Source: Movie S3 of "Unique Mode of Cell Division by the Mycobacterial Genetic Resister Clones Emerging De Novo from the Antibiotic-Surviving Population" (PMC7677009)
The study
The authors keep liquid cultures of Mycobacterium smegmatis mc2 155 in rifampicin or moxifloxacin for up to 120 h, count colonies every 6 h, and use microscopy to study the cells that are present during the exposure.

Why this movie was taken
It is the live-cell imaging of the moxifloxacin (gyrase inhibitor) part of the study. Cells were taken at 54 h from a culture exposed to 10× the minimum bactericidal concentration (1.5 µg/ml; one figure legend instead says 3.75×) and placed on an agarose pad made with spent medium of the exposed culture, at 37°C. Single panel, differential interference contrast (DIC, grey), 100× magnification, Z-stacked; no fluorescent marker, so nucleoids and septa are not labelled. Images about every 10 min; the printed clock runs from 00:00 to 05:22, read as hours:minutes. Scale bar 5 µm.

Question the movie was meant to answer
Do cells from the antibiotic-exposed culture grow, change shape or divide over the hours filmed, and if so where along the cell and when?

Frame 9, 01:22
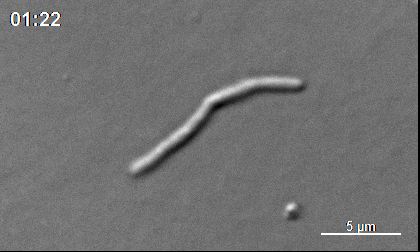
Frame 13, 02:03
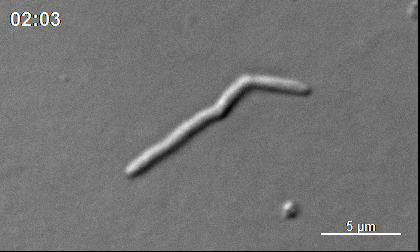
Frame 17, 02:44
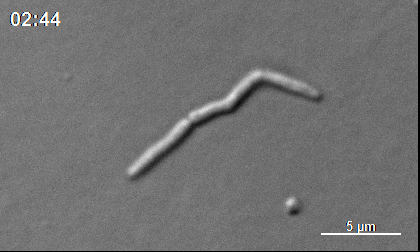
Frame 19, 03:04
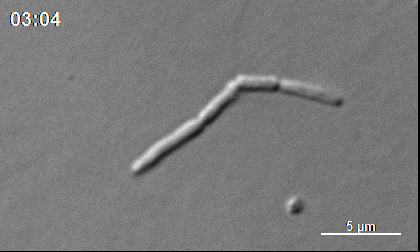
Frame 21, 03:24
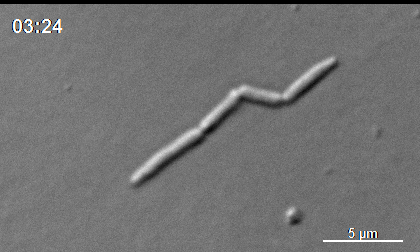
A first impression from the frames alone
Joints reverse their bend when they yield, instead of snapping further in the direction they were already bent. Seen: the kink changes bending sense between 01:42 and 01:52 and back again between 02:44 and 02:54. The elbow bends about 50° one way until 02:44, nearly straightens by 02:54, then snaps about 45° the opposite way by 03:24. The first cleft site bends slightly one way before 01:42, the other way at 02:13, and back by 02:54. A rigid roll of the whole cell explains the first flip poorly, because the elbow kept its sense while the kink reversed. Known: V-snapping is described as uneven tearing of the outer wall leaving a hinge on one side. Inference: these joints behave like two-way hinges. A tear that starts on the inside of an existing bend and pushes the new ends apart there would reverse the bend; a tear on the stretched outer side would deepen it. A compliant central tether is another possibility.

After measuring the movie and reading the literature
Bends flip, but not as a joint rule
In this one dividing mycobacterial filament the bends really do flip in three jumps, but joints in this and two other movies deepen their earlier bend at least as often as they reverse it, so there is no sign of a rule that joints reverse when they yield.

What cannot be tested comes first: DIC images ten minutes apart do not show which side of a joint tears, depth was not recorded, and no untreated movie is available. This is one filament with three jumps.

The flips are real. The kink is steady at about -29° through 01:42, about +20° from 01:52, -41° at 02:54 and finally -75°. The elbow goes from -21° to -51° and -63°, relaxes to -17° at 02:54, then reaches about +50° at 03:24. The first cleft site goes from +12° to -21° and back to +9°. Between quiet frames bends change by at most 5.8°; the large jumps are 22-68°.

The rule built on them is not supported. The elbow's first step deepened its bend, the kink deepened after 02:54 and a fourth joint simply deepened; three of four joints end in their early sense. In the rifampicin movies, S1 has two reversals and one deepening, and S2 a clear deepening. Among the joints whose starting sense could be measured, five of eight keep it and three reverse, several from bends under 10°.

The simplest account is ordinary mechanical snapping in a chain of stiff rods (about 0.55). At 01:52 two middle links exchange orientation while the arms barely move; at 03:24 mainly the right arm swings. At 02:54, however, three rods turn, and the segment left of the kink lengthens while the one to its right shortens, so tilt or joint misplacement may contribute. The middle piece nearly mirror-inverts, so a partial roll remains open (about 0.3), and the 03:24 swing coincides with a frame shift.

I tested whether neighbouring joints drive each other. Their changes oppose in 5 of 6 event comparisons, but also in 29 of 38 quiet ones, and about 67% is expected from independently turning rods. That is geometry, not mechanism. All six measured neighbouring pairs end with opposite bends, but this was noticed afterwards, and in this movie the kink and V shared one sense before 01:52 and from 02:54 to 03:14.

The paper prints the relevant stills in Fig. S6D, marks only constrictions, and mentions V-shaped bends as impending snapping. Fast hinged and straight separation in M. smegmatis, and chain-reaction snapping in Streptomyces, are known (PMC4999543). What is left is a small record of bend signs in antibiotic-exposed filaments: a new case of known behaviour, of low interest until counted in many treated and untreated cells.

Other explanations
(1) Two-way hinge with the tear on the inside of an existing bend. FOR: the V joint (-63, -17, +50); the kink flips twice. AGAINST: deepening at the elbow at fr 12, the kink after fr 18, the fourth joint, S1 upper and S2 lower; 5 of 8 joints keep their sense. As a general rule about 0.05; at the V joint alone about 0.2, untestable here.
(2) Out-of-plane roll, tilt or twist of the middle piece. FOR: near mirror inversion (r -0.75, -0.79); at fr 12 reflecting 49/20 about a chord of about 34° predicts 19/48 against 23/45 seen by fr 13; uneven length jump at fr 18. AGAINST: amplitude not preserved (0.57, 0.25-0.37, 0.95 um); normal length at fr 12; requires twist at the end joints. A planar movie cannot exclude it: about 0.3. Rigid roll of the whole cell: about 0.05, since the elbow kept its sign.
(3) Disturbance by refocusing, stage or medium exchange. FOR: frame shift at fr 21; debris changes; syringe well in Methods. AGAINST: shape changes are local. As a trigger about 0.2 (can coexist with the others), as sole cause about 0.05.
(4) Joint misplacement by tracing. The flips are plain by eye, but the kink may be misplaced by up to about 14 px at fr 17-18; about 0.1 that this alters the reading there, under 0.03 that it makes the flips.

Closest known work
PMC4999543 (Zhou et al., mBio 2016; passages opened) is nearest. Same: M. smegmatis separates within about 10 ms into hinged V pairs, or fast but straight when rotation is resisted; hinge position described as random for cocci; several sites on one Streptomyces hypha snap together or in quick succession, possibly from tension built by adjacent snaps. Differs: no antibiotic, and no bend sense before against after separation in the passages read. What is left as new is only the bend-sign record of a few antibiotic-exposed filaments. PMC3989709 (keyword search only): no match for snapping, V-shape, rupture or hinge. Nine searches returned no title or opening about reversal of a pre-bend; this is not proof of absence.

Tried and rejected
My own claim that one turning link explains all flips: narrowed, because fr 18 moves three rods. Coupling of neighbouring joints as evidence: rejected (events 5 of 6, quiet frames 29 of 38, independent rods about 67%; the counts printed in a check were wrong through a Boolean sum and were redone). Whole-cell rigid roll: elbow kept its sign. No repeated frames in S3; S2 has repeats, so only distinct frames count. First tracing of S1/S2 was off the cell or quantised and replaced; degenerate fits (S1 fr 15, main fr 12, S2 fr 24) not used. Gradient energy showed no clear defocus of the middle piece, but DIC contrast depends on orientation, so tilt is not excluded.

